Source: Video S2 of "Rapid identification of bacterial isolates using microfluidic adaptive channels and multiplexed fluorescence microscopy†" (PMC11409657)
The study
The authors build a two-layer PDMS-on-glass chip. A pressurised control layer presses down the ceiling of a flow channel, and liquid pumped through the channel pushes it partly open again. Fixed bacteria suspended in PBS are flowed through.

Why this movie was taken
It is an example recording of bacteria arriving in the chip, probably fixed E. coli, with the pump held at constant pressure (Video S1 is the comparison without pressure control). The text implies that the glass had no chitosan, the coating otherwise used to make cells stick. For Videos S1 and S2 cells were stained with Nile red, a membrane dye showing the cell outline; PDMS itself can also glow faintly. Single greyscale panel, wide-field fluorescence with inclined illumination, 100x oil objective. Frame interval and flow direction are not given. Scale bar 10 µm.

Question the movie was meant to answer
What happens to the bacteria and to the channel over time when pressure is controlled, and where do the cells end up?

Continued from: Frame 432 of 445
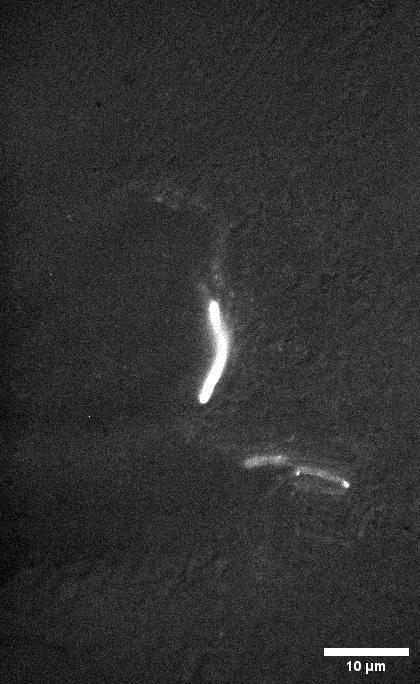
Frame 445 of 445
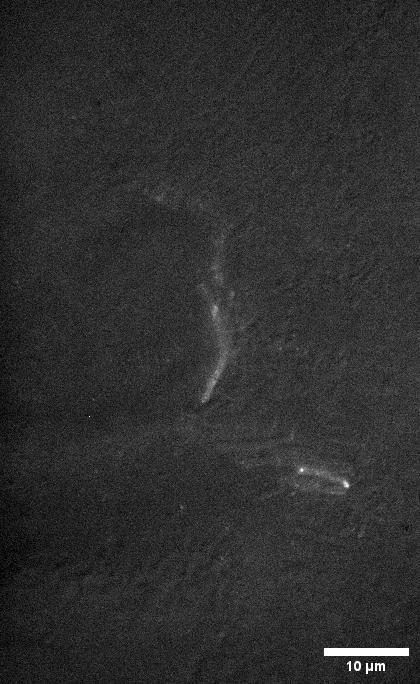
The channel has held both newcomers, and the movie ends with cells accumulated on and beside earlier captures. The long body over the V keeps its place, angle and bend as it fades from saturated to faint, most steeply before frame 439, consistent with Nile red bleaching. Its middle dims more than its ends, leaving two arms at the bend. This is compatible with two joined rods, but no septum shows, so a bent filament remains possible.

The dim rod beside the dragged cell loses over 40% of its signal in the first interval, then fades more slowly to a trace by 436 without visibly leaving. A fast first step could be an easily bleached dye fraction, which saturation would hide in brighter cells, or a slight loss of focus as it settled.

The dragged cell's near bright spot brightens at 439 and shifts about 0.4 µm at 440, while its far pole stays fixed. Bleaching cannot brighten it, so a small stained particle may have landed there, or the near end may have flexed into better focus.

Overall, the movie suggests that a narrowing along the row, helped by snagging on held cells, holds most cells, with occasional release. It cannot separate wedging from adhesion, and bleaching hides much of the final load.

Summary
Pumped PBS carries dead, fixed rods between glass and a pressed PDMS ceiling, so cells move or stop through flow, confinement and contact with walls or other cells. Frames 1–7 show only faint marks fixed to one wall. At 8–9 they give way to a ribbed texture, probably the ceiling coming into focus as it is pressed down, though refocusing would look similar. Rods come to rest by frames 23 and 52. From then on cells enter from one open side, seen as one-frame streaks (97, 205, 288) and as a full path about 30 µm long at 219, and stop along a loose, bent row. Supply is irregular: no clear new rod arrives between 289 and 310, then several do by 344. Each held cell fades in place within tens of frames, as expected if Nile red bleaches. Some move again: a short cell slips about 3 µm at 378–380, a larger one slides about 10 µm at 396, and a short rod leaves open space at 404. At 445 most captured cells are barely visible.

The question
Under constant pressure, most bacteria that can be followed stop and stay in focus in the row rather than spreading evenly (154, 289, 345, 445). The row keeps nearly the same position from about frame 61 to the end. In the companion recording without pressure control (Video S1), which shows the same site, cells first stop in a similar place, but then the wall texture fades and the resting cells advance by nearly 20 µm in the flow direction. Pressure control is thus probably what keeps the capture line in place, though this compares one recording of each kind. Retention is strong but not absolute. The gap seems fairly steady, apart from brief blurring near 77–81, 110–112 and 282; new cells landed during the last two. Ceiling height is never measured, so wedging, weak adhesion and snagging cannot be separated, and bleaching prevents a final count.

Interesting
First, the row probably marks where the gap falls to about a cell's width: streaks cross only the entry side, resting rods almost never lie on it, and Video S1 starts a similar line with few held cells. Held cells may still recruit others, as when the trail at 219 bends beside a held rod. Mapping gap height by interference and comparing bead capture with and without pre-held cells would separate the two.

Second, many bodies are 7–12 µm long, unusual for typical E. coli. They could be filaments, unseparated cells or rods joined by fixation, and the channel might preferentially trap long ones; the cell that slipped beyond the row at 380 was only 2 µm. I am moderately sure of the lengths once glare fades, but not of the cause. Compare lengths in the input suspension, with DNA and septum labels.

Third, polar or internal spots often outlast the envelope signal (154, 345, 445). They could be lipid-rich domains, septa, membrane clumped by fixation, or simply more membrane along the light path. The persistence is clear; its meaning is uncertain. Compare live and fixed cells with a second membrane dye, a lipid-domain probe and bleaching curves.

